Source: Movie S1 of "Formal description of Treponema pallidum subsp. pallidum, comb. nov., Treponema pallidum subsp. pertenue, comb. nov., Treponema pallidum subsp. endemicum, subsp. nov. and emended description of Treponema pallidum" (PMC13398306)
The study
The authors formally describe three subspecies of the spirochaete Treponema pallidum, designate type strains, and compare genome sequences to find regions that help tell the subspecies apart.

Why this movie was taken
It accompanies the general description of the cells of this species. It shows T. pallidum subsp. pallidum, Nichols type strain, grown in vitro and freshly suspended (about 2 x 10^7 per ml) in TpCM2 culture medium with 1% (w/v) methyl cellulose added to increase viscosity. Single-panel greyscale darkfield microscopy, with no fluorescent marker: bacteria scatter light and appear bright on a dark background. Nikon E600 microscope, 100X objective, CytoViva darkfield illumination, PCO.Panda camera. The image sits inside a black border. The file has 349 frames; no clock or scale bar is visible in the first and last frames, and the frame interval and pixel size are not stated.

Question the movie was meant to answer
What do individual cells look like and how, if at all, do they behave over time in this viscous medium?

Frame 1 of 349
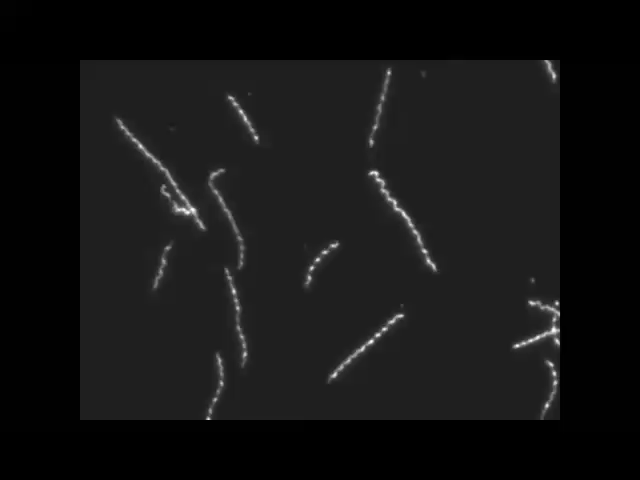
Each bright thread is a *Treponema pallidum* cell, a spirochaete so thin (about 0.18 µm [PMC11868658]) that darkfield shows it by scattered light alone. Work on spirochaetes shows a flexible protoplasmic cylinder with a peptidoglycan layer and an outer membrane. Between them lie periplasmic flagella; in this species two to four are inserted at each end and overlap in mid-cell [PMC11868658]. Their motors turn the filaments inside the cell envelope, so the whole body rotates and undulates. In thin fluid some spirochaetes make little progress; a relative, *T. denticola*, cannot swim at all until a polymer such as methyl cellulose gives its waves something to push against [PMC7225975], somewhat as tissue matrix might. The movie shows how *T. pallidum* behaves in such a medium.

At the start, the cells lie well dispersed and keep their wave-shaped bodies: regularly spaced bright beads and zigzags mark successive turns along most of them. Several cells also curve on a larger scale; one has a hooked end and another is sharply folded against a long neighbour, showing that the cell body bends readily. Apparent length varies about threefold, from roughly five to fourteen turns. At the published 1.1 µm per turn this would be about 5 to 16 µm, close to the 6 to 20 µm reported. The spread probably reflects growth and division stage, though tilt out of focus can shorten a cell and end-to-end pairs can mimic a long one. Intact waveform fits living cells, but a single frame cannot show whether they are rotating or swimming.

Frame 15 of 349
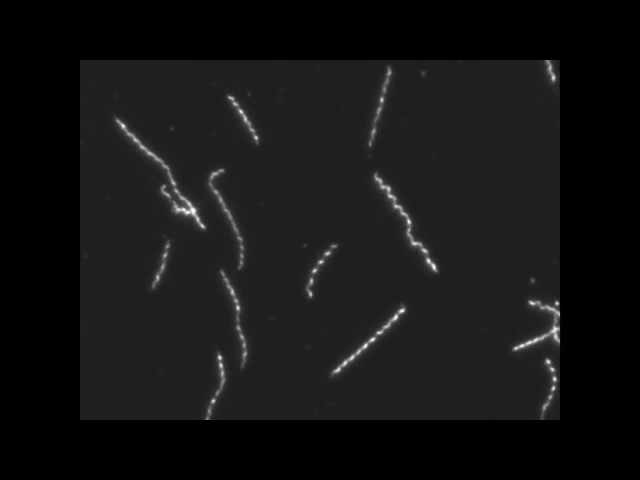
Some cells are actively flexing and probably rotating, yet hardly travelling. The long cell near the centre changes most: its hooked upper end unrolls and, over the last few frames, a sharp S-shaped kink forms at and just below mid-body while its lower end stays almost in place. Because the flagella from the two poles overlap in mid-cell, the kink may show the halves being driven in mismatched ways, so that the flexible cylinder buckles between them. A pliable division site is another possibility. The long cell beside the folded one also gains a mid-body bend.

The short curved cell slides a little along its own axis and its lower tip re-hooks as the bright beads shift, as expected if successive turns roll through the light, though the sampling cannot give a rotation direction. The straight cell below the central one shifts along its own axis toward it, both ends moving by about half a turn, the first hint of net swimming. The hooked and folded cells barely change, so activity differs between cells. Localised bending beside nearly still neighbours argues against drift alone, and probably reflects flagellar torque.

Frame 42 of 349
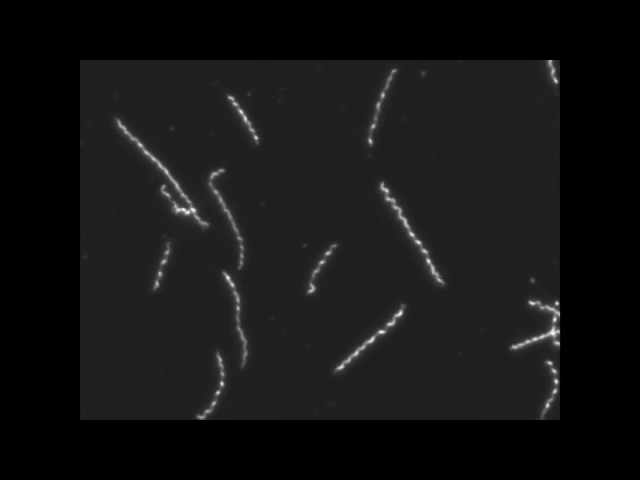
The long central cell springs straight, then advances along its own axis, so its flexing now gives some net movement. Its mid-body kink is gone by frame 24 as the lower end pushes outward; after a near pause, both ends shift the same way between frames 33 and 42, ending about one helical turn ahead. The flagella probably turn the body so that its waves push against the polymer, though rotation itself is not resolved. The long cell beside the folded one also loses its bend while its lower tip turns outward. Such recovery suggests transient, elastic buckling and weakens the idea of a fixed weak division site.

Bending continues elsewhere: the short curved cell tightens its lower hook, the uppermost long cell bows, and the lowest cell curls its far tip into view. The hooked, folded and short upper cells hold position, arguing against bulk flow; they may be inactive or stuck to the glass.

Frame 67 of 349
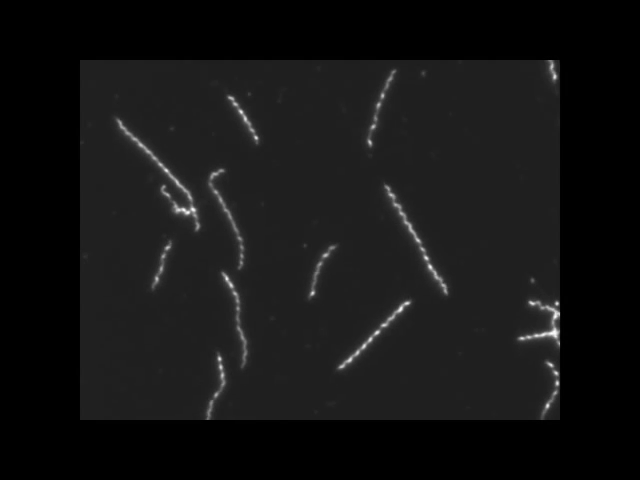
The cells now convert activity into different outcomes: two make small axial movements, while others mainly bend or pivot. The long central cell keeps advancing lower end first until about frame 55 and then stops: its lower end pushes outward by nearly one turn and its upper end follows by less than half, as its coarse zigzags become finer and more even. So a short swim seems combined with a flexible body stretching straighter, although bringing a tilted end level could also make it look longer. The straight cell below bows briefly around frame 50, recovers, then shifts lengthwise toward the central cell, both ends moving together by less than a turn.

The long cell beside the folded one keeps its upper end fixed while its lower third swings and bends sharply close to their contact. Because this bend lies off mid-cell, it fits local torque or a snag better than a division site. The short curved cell holds its hook until frame 63, then opens into a smooth arc by 67, so hooks too can be reversible. The lowest cell kinks, and a clustered cell swings its free end as though tethered by its neighbours. The hooked and folded cells remain still.

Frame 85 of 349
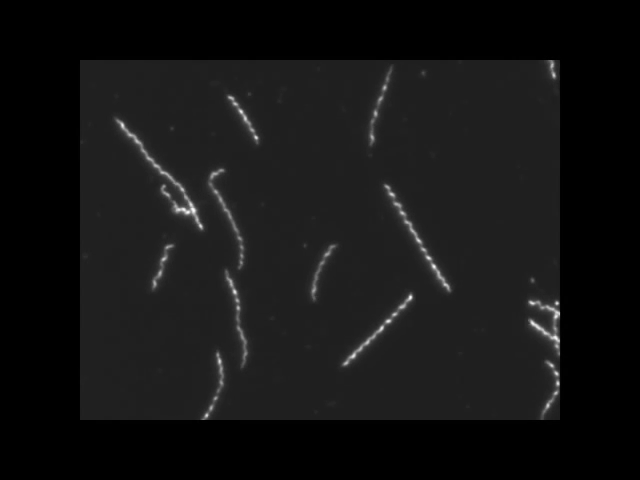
Most active cells are working against constraints, so their torque is bending and pivoting them more than propelling them. The cell in the edge cluster shows this best: its free end sweeps steadily through a wide arc while its body stays nearly straight and its crossing with a neighbour shifts the opposite way. It behaves like a lever turning about a hold near the cluster, although its anchored part is out of view and could be doing the driving.

The long cell beside the folded one releases its sharp bend, mostly by frame 73, and its lower end projects outward. Its upper end stays fixed while a gentler bend and coarser zigzags appear nearer mid-cell, which favours a temporary snag. The lowest cell's kink also relaxes into an arc, again pointing to elastic recovery.

The straight cell keeps inching toward the central cell, about half a turn, while the central cell only pivots slightly. One short cell ends with a newly hooked tip; the hooked and folded cells remain still.

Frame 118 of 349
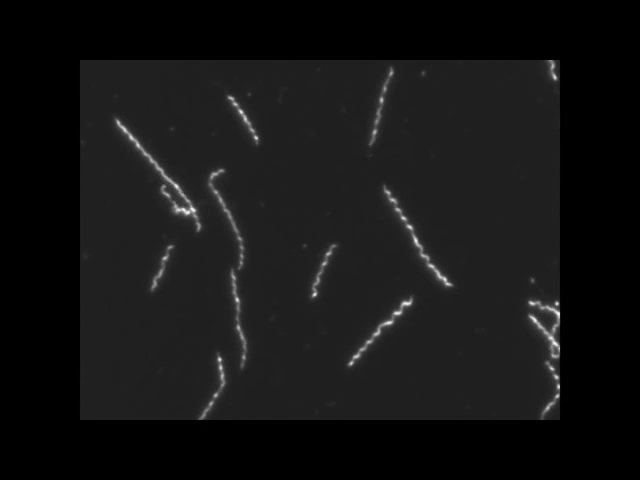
Two neighbouring cells now appear to coil rather than progress. The straight cell keeps advancing toward the central cell until about frame 96–101, then slips back: its leading end retreats by about one turn and its rear end by less than half a turn. The body shortens slightly and its zigzags coarsen. The central cell's lower end draws inward and sideways from about frame 101, its turns coarsen, and a bend returns below mid-body by frame 113, while its upper end holds. Probably the two ends of each cell are pushing inward, or slowing unequally, so the elastic body is compressed; tilt could add to the shortening. The cells never visibly touch, so a direct collision is unlikely. A bend again in the lower half of the central cell somewhat revives the idea of mismatched halves.

The edge-cluster cell reverses its sweep, extends outward by frame 107, then swings steeply as a loop appears beside its far end, possibly the entangled anchor. The lowest cell kinks again, while the uppermost long cell straightens. The hooked and folded cells stay still.

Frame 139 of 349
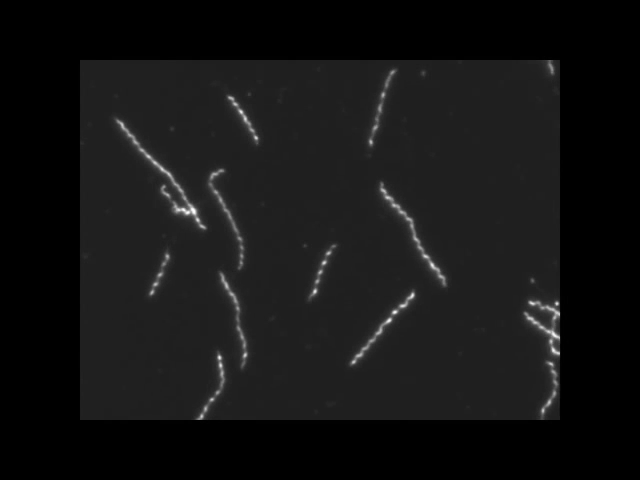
The cells are releasing stored bends and quickly forming new ones, so flagellar work still gives little net travel. The straight cell loses its coarse turns and mid-body bend by about frame 132, regaining a fine, even waveform as its leading end re-extends by about half a turn. The central cell also straightens, then buckles abruptly between frames 135 and 139. Its lower end draws inward while its upper end pushes outward by about half a turn, so the buckle coincides with a first slight shift upper end first, opposite to its early travel. This kink falls above mid-cell, about two-fifths of the way down, whereas the earlier bends lay at or below the middle. The bending site therefore varies, which speaks against one soft spot and leaves mismatched drive from the two poles the likelier cause.

The long cell beside the folded one swings its lower tip in and out repeatedly, the best hint so far of a bent end gyrating, though side-to-side flexing would look similar. The cell below the hooked one pivots its upper half away while its lower end holds, and a short cell slides slightly lengthwise. The edge-cluster cell swings steeper, then sweeps back as the adjoining loop opens. The hooked and folded cells remain still.

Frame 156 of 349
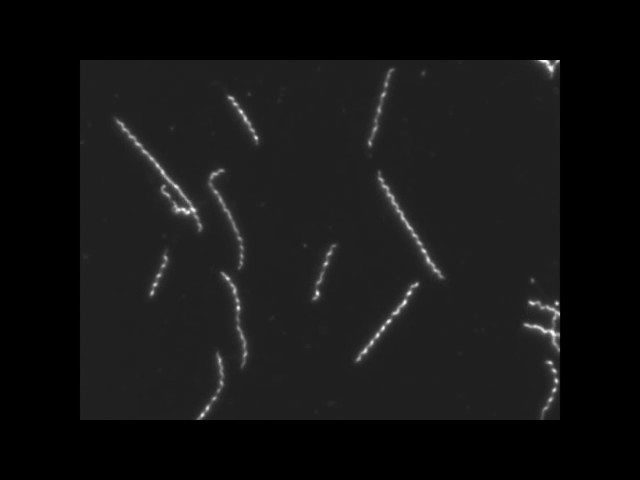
The central cell switches from buckling to travelling. Its mid-body kink flattens between frames 142 and 147 while its ends hardly move. The straightened body then shifts upper end first through frame 156, both ends moving together by somewhat under a helical turn. In the related spirochaete *Borrelia*, cells flex when the motors at the two poles turn in the same sense and run when they turn in opposite senses. A similar return to coordination probably explains this sequence. The cell's lower tip also flips sides repeatedly, as a rotating bent end would, though sampling leaves the rotation unproven.

The straight cell resumes its advance with an even waveform, so its earlier retreat was temporary. The long cell beside the folded one loses its gentle bend, and the short curved cell re-hooks its lower tip. The edge-cluster cell swings flatter as its adjoining loop opens out, and entangled cells move into view at the upper corner. The hooked and folded cells stay still.

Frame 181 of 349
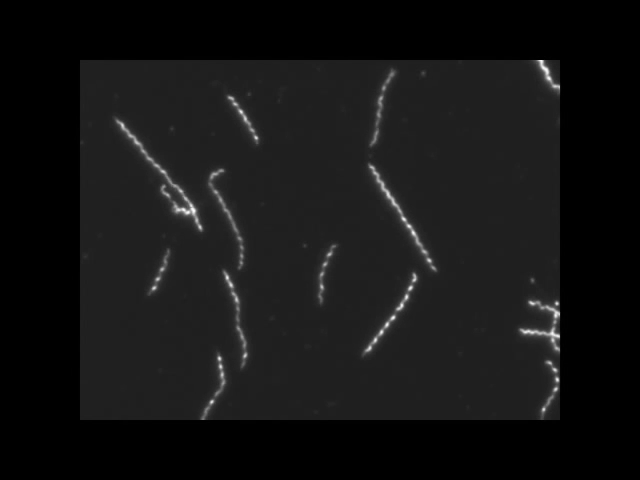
The central and straight cells are now keeping up slow swimming, so their drive stays coordinated longer than in most earlier episodes. The central cell travels upper end first by about another turn, with some sideways slip, while both ends move together and its even waveform never buckles. Most of this comes before about frame 173, then it slows. Other spirochaetes gain only about a sixth to a quarter of a wavelength per body rotation, and more in viscous media [PMC7225975]. If *T. pallidum* is similar, an advance of one turn would take several rotations, but rotation is still unresolved here.

The straight cell's rear end also follows forward, but its leading half bends and swings steeper as its tip repeatedly changes direction, which fits a gyrating end steering the body. It still does not touch the central cell.

The short curved cell deepens its lower hook at frame 160, then opens into an arc while its upper end holds. The uppermost long cell bows again, the lowest cell re-kinks, and the edge-cluster cell swings outward and straightens. Hooked and folded cells remain still.

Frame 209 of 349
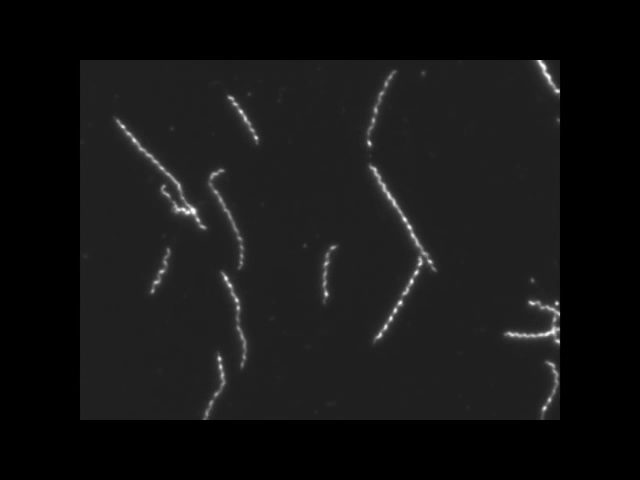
The straight cell sustains its swim while the central cell stalls, so their drive states have diverged. The straight cell advances by about one and a half turns, faster than over earlier intervals. Its leading half swings steeper, and its tip meets the lower part of the central cell by about frame 204–209. Depth is unresolved, so they may be crossing rather than touching. The central cell holds its ends in place and bends slightly near its lower third around frames 186 and 204. The first bend precedes the meeting, so contact is not needed to explain it.

The edge-cluster cell slides outward, mostly after frame 200, suggesting that its hold is partly yielding. The uppermost long cell hooks its upper end sharply by frame 204, then reopens by 209, as an elastic end under changing torque could. The short curved cell hooks its upper end instead of its lower one, showing that either pole region can bend. The long cell beside the folded one bends again near their contact, consistent with a recurring snag. The hooked and folded cells remain still.

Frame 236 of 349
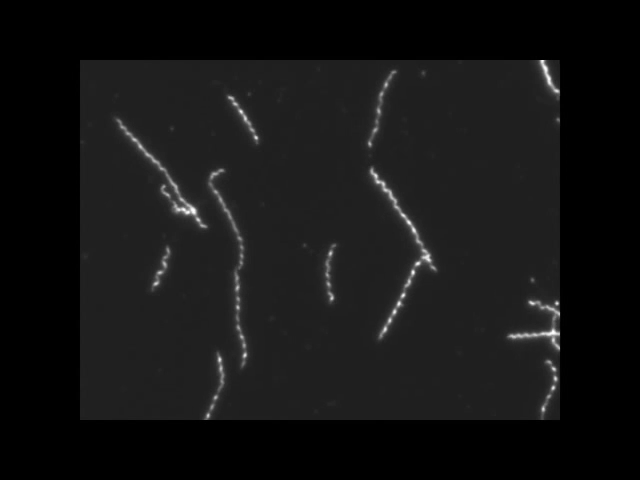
The cells are mostly pivoting and bending again, and the straight cell's run has slowed. Both its ends still creep forward, by less than a helical turn, and by frame 231 its tip bends across the central cell. That cell's lower tip stays put, so contact, if the two share a depth, does not push it along. The central cell bends briefly near frame 223 and straightens by 231, then its upper end draws in slightly and its upper turns coarsen, as local compression by unequal drive at the poles would probably produce.

The cell below the hooked one swings its upper end back in, fastest between frames 213 and 218, pivoting about its steady lower end. It ends lined up with the hooked cell's lower tip, a pair that looks like one long cell but is not a dividing one. The hooked cell does not respond, again suggesting it is stuck or inactive.

The short curved cell opens its upper hook by 218, the lowest cell's kink relaxes by 236, and the edge-cluster cell straightens and draws slightly inward.

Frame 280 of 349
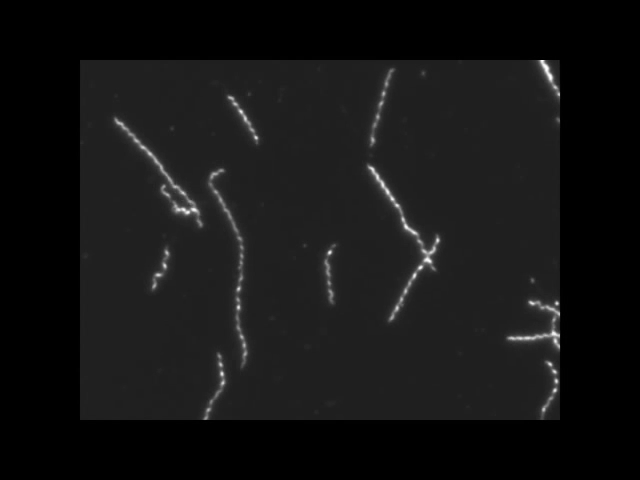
The straight cell resumes its run and passes right across the central cell, showing that meeting another cell does not stop it. Its tip emerges beyond the central cell between frames 251 and 258, and its rear follows steadily to 280, a gain of about two turns. Its body bows and then straightens, while its protruding tip turns more steeply, perhaps as a gyrating end would. The central cell's lower tip stays in place, so the cells probably pass at different depths or slip past with little drag.

The central cell first bows strongly: its upper third curls to one side and its upper end draws in by more than half a turn around frames 239–245, with its turns coarsened. It springs straight again by 248–251, again as an elastic body would, without travelling. It bends briefly at 258, recovers, then kinks sharply by 273–280. This kink lies just below mid-cell, whereas the one at 139 lay above it, arguing against one fixed soft site. Mismatched drive from the poles remains likely, though a snag at the crossing could contribute.

The long cell beside the folded one bends again, the uppermost long cell straightens, and the edge-cluster cell dips and returns. The hooked and folded cells remain still.

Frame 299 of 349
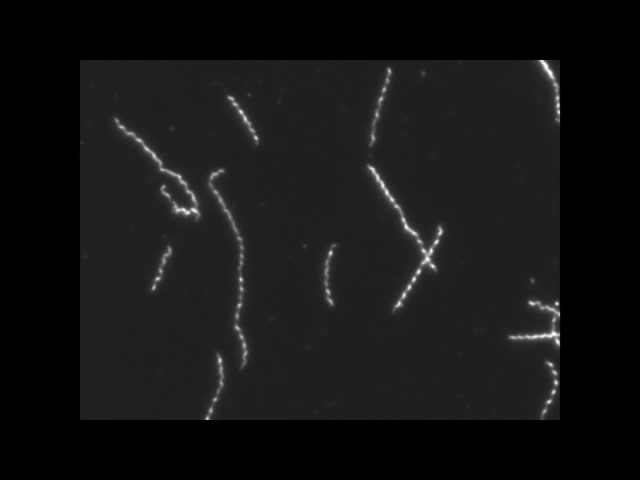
The long cell beside the folded one is now turning its drive into buckling rather than travel. Its upper end stays fixed while its lower tip draws in, mostly by frame 283. The body bows in two places at once: a bend near its upper end shows at 283–289 and flattens by 293, and another opens near the contact and forms a loop with the folded cell by 293. By 299 the sharpest kink lies near mid-cell. The bend thus moves along the body as the shortening persists. The lower part is probably pushing against a held upper end, with the contact acting as a snag, so bending at mid-cell need not require opposed flagellar drive.

The straight cell swims on past the central cell by about one turn, both ends advancing together and its body straight. The central cell keeps its kink and end positions throughout, longer than earlier buckles, so its opposing forces may be balanced or the crossing may hold it.

The short cell below the folded one loses its lower kink by 293. The cell below the hooked one kinks near its upper end at 283–291; that kink evens out while another forms in its lower half by 293–299. The adjoining hooked cell stays unchanged, supporting two separate cells.

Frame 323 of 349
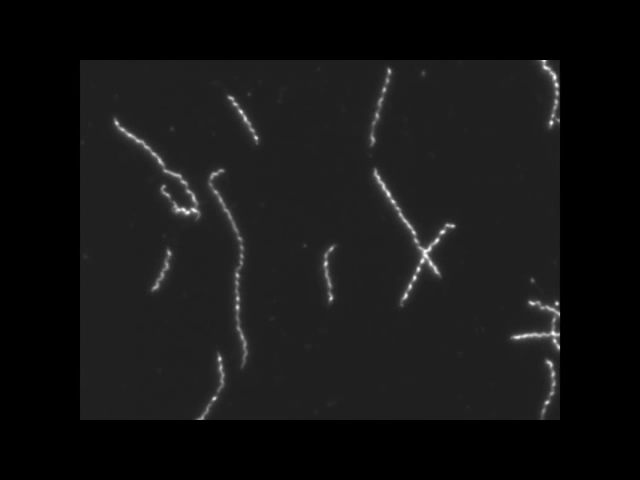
The central cell reverses its travel: after going upper end first earlier, it now moves lower end first. Its kink persists through frame 307 and is gone by 311 as the lower tip pushes outward; the upper end then bends briefly near 319 and follows, giving a shift of just under one turn with a straight body by 323. Spirochaetes generally can reverse by switching motor rotation at both poles, and rotational reversal and flexion are both described as typical of this species [PMC11868658], so the long buckle was probably opposed drive before one pole switched. Because it straightens while the cells still cross, the crossing was probably not holding the kink.

The straight cell keeps swimming at an unchanged pace, advancing by about one turn, while its leading tip flips repeatedly between hooked and upright, as a gyrating bent end would. So its run continues past a neighbour that has just reversed. The long cell beside the folded one keeps its buckle and fixed upper end, consistent with a lasting snag. The short curved cell re-hooks its upper end, and the corner cell bends sharply and swings its tip inward. The hooked and folded cells remain still.

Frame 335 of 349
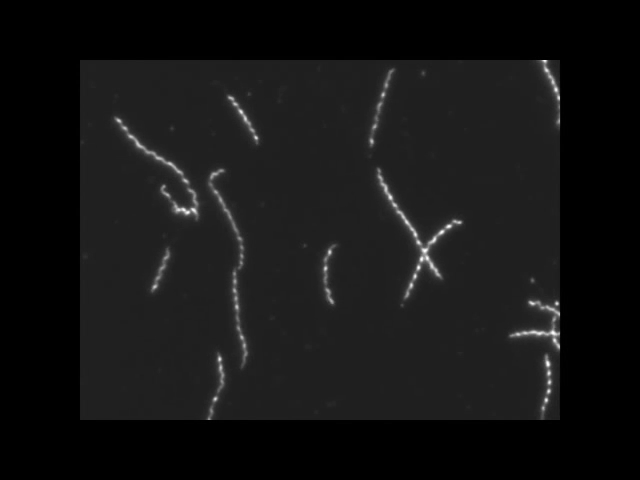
The cells are mostly releasing bends, so this is a phase of elastic recovery with little net travel. The long cell beside the folded one loses its mid-body kink by frame 325 and relaxes into a smooth arc, while both ends stay nearly fixed. Easing of flagellar torque probably spread the bend along the body without freeing the ends, so the snag may persist even though the sharp buckle did not.

The central cell's lower-end-first run stalls: its lower tip barely advances while its upper tip flicks from side to side. The straight cell creeps forward by under one turn and its leading half bows. Its tip keeps alternating between sideways and upright, again fitting gyration.

The upper corner cell swings back outward and straightens, the lower corner cell unbends by about frame 333, and the short curved cell opens its upper hook into an arc. The cell below the hooked one shifts sideways, exposing a clear offset between their ends that confirms two cells. The hooked and folded cells remain still.

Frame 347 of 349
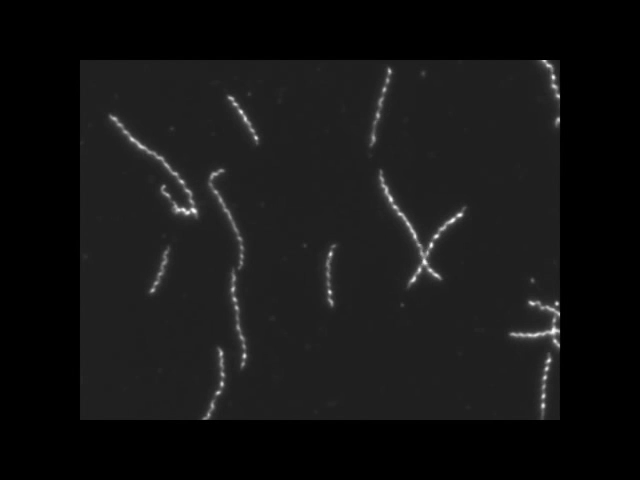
The straight cell is swimming steadily again, at its fastest averaged pace so far, while other cells mostly straighten. Its rear and leading ends advance together by a little over one turn, and its tip settles from hooked to steeper. Its crossing also slides toward the central cell's lower end. That cell keeps its lower tip in place but bends at the crossing, most clearly from frame 343. Bends in both cells there hint at a lateral push, making contact more plausible than before, although unequal flagellar drive could bend the central cell too.

The long cell beside the folded one straightens as its upper end moves outward, mainly after frame 339, by under one turn. That end was therefore not permanently anchored; stored bending or renewed drive could have pushed it out. The lowest cell also starts to move: after keeping its upper tip in one place since the start, it pushes that tip outward by about half a turn from frame 341. Its far end is out of view, so swimming cannot be told from straightening. The short curved cell kinks briefly near frame 341, then flattens. The hooked and folded cells remain still, so activity differs between cells to the end.

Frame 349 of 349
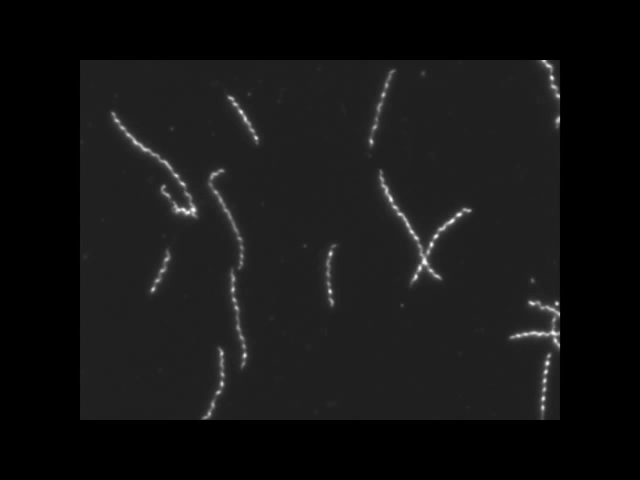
The straight cell is still swimming as the movie ends. Its rear and leading ends move forward together by about a third of a turn, while its tip flips from steep to sideways within one frame and stays there. That fits a gyrating end, although the sampling still cannot prove rotation. The central cell keeps both tips and its gentle bend, so the passing cell does not carry it along.

Other active cells flex without clear travel. The edge-cluster cell's free end dips into a shallow bow, the uppermost long cell turns its upper tip sideways, and the long cell beside the folded one swings its upper end across, again showing that this end is free. The hooked and folded cells remain still.

Overall, in this viscous medium active cells alternate slow runs with bending and recovery, probably as drive from the two poles falls in and out of coordination, while some cells never move.

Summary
*Treponema pallidum* cells are thin and flexible, described as spiral to wave-shaped with about 1.1 µm per turn [PMC11868658]. From other work, motors at both poles turn periplasmic flagella inside the envelope, rotating and undulating the body. In this viscous medium, active cells alternated slow runs with bending and elastic recovery. The central cell kinked at about 13–20, advanced lower end first by about two turns until frame 55, then mostly flexed. It buckled at 135–145, ran upper end first to about 178, bowed at 239–245, kinked again at about 270–307, and ran lower end first from 308, slowing after 323. It ended within about one turn of its starting place. The straight cell kept one heading despite pauses and a brief retreat (about 101–118). It met the central cell at about 204–209, emerged beyond it by 258, swam fastest at the end, and travelled about 1.3 times its own length overall (12–13 turns, about 14 µm if the published wavelength applies). Buckling probably reflects mismatched drive from the two poles. Other cells pivoted or re-hooked their ends, while the hooked, folded and short upper cells did not move. Times are frame numbers because the interval is unknown.

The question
The movie answers this partly. It clearly shows thin, wave-shaped cells of roughly threefold varied length, some straight and others curved, hooked or folded (frame 1). It also shows that many flex, straighten and pivot, with a buckle at 299 relaxed by 335. Translation is clear for the straight cell (compare 1, 181, 299 and 349), and the central cell reverses direction (compare 1, 85, 181 and 349). Still neighbours argue against bulk flow. Rotation is suggested by flipping tips (139–156, 311–349) but not resolved. Without a frame interval, scale or thin-medium control, the movie cannot give speeds or show what viscosity contributes.

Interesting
1. A sharp kink preceded or began each of the central cell's three runs (13–20, 135–145, 270–307), and the last two runs reversed its direction, whereas the straight cell kept its heading. Opposed polar drive could be an intermediate state during reversal. Bends at about 113, 223, 240 and 258 led to no run, however, and the site varied from above to below mid-cell. Confidence is moderate for the sequence and low for the mechanism. Faster imaging of many cells, with the poles marked, could test whether buckles predict reversals.

2. The long cell beside the folded one drew in its lower end by about one turn, mostly by 283, then extended its upper end by about half a turn at 339–347. This gave a two-step shift, as if compression were stored and released. That might help a cell move through tight spaces, but it is a single event and a snag could explain it. Tracking both ends in microchannels or gels would test it.

3. Three cells kept their shapes throughout while neighbours worked. They could be dead, de-energised or stuck. Long stillness need not mean inactivity, since two long-fixed ends, of the long cell beside the folded one and of the lowest cell, moved only after about frame 339. I am confident of the difference but not its cause. Viability or membrane-potential dyes, and gentle flow to free attached cells, could separate these possibilities.

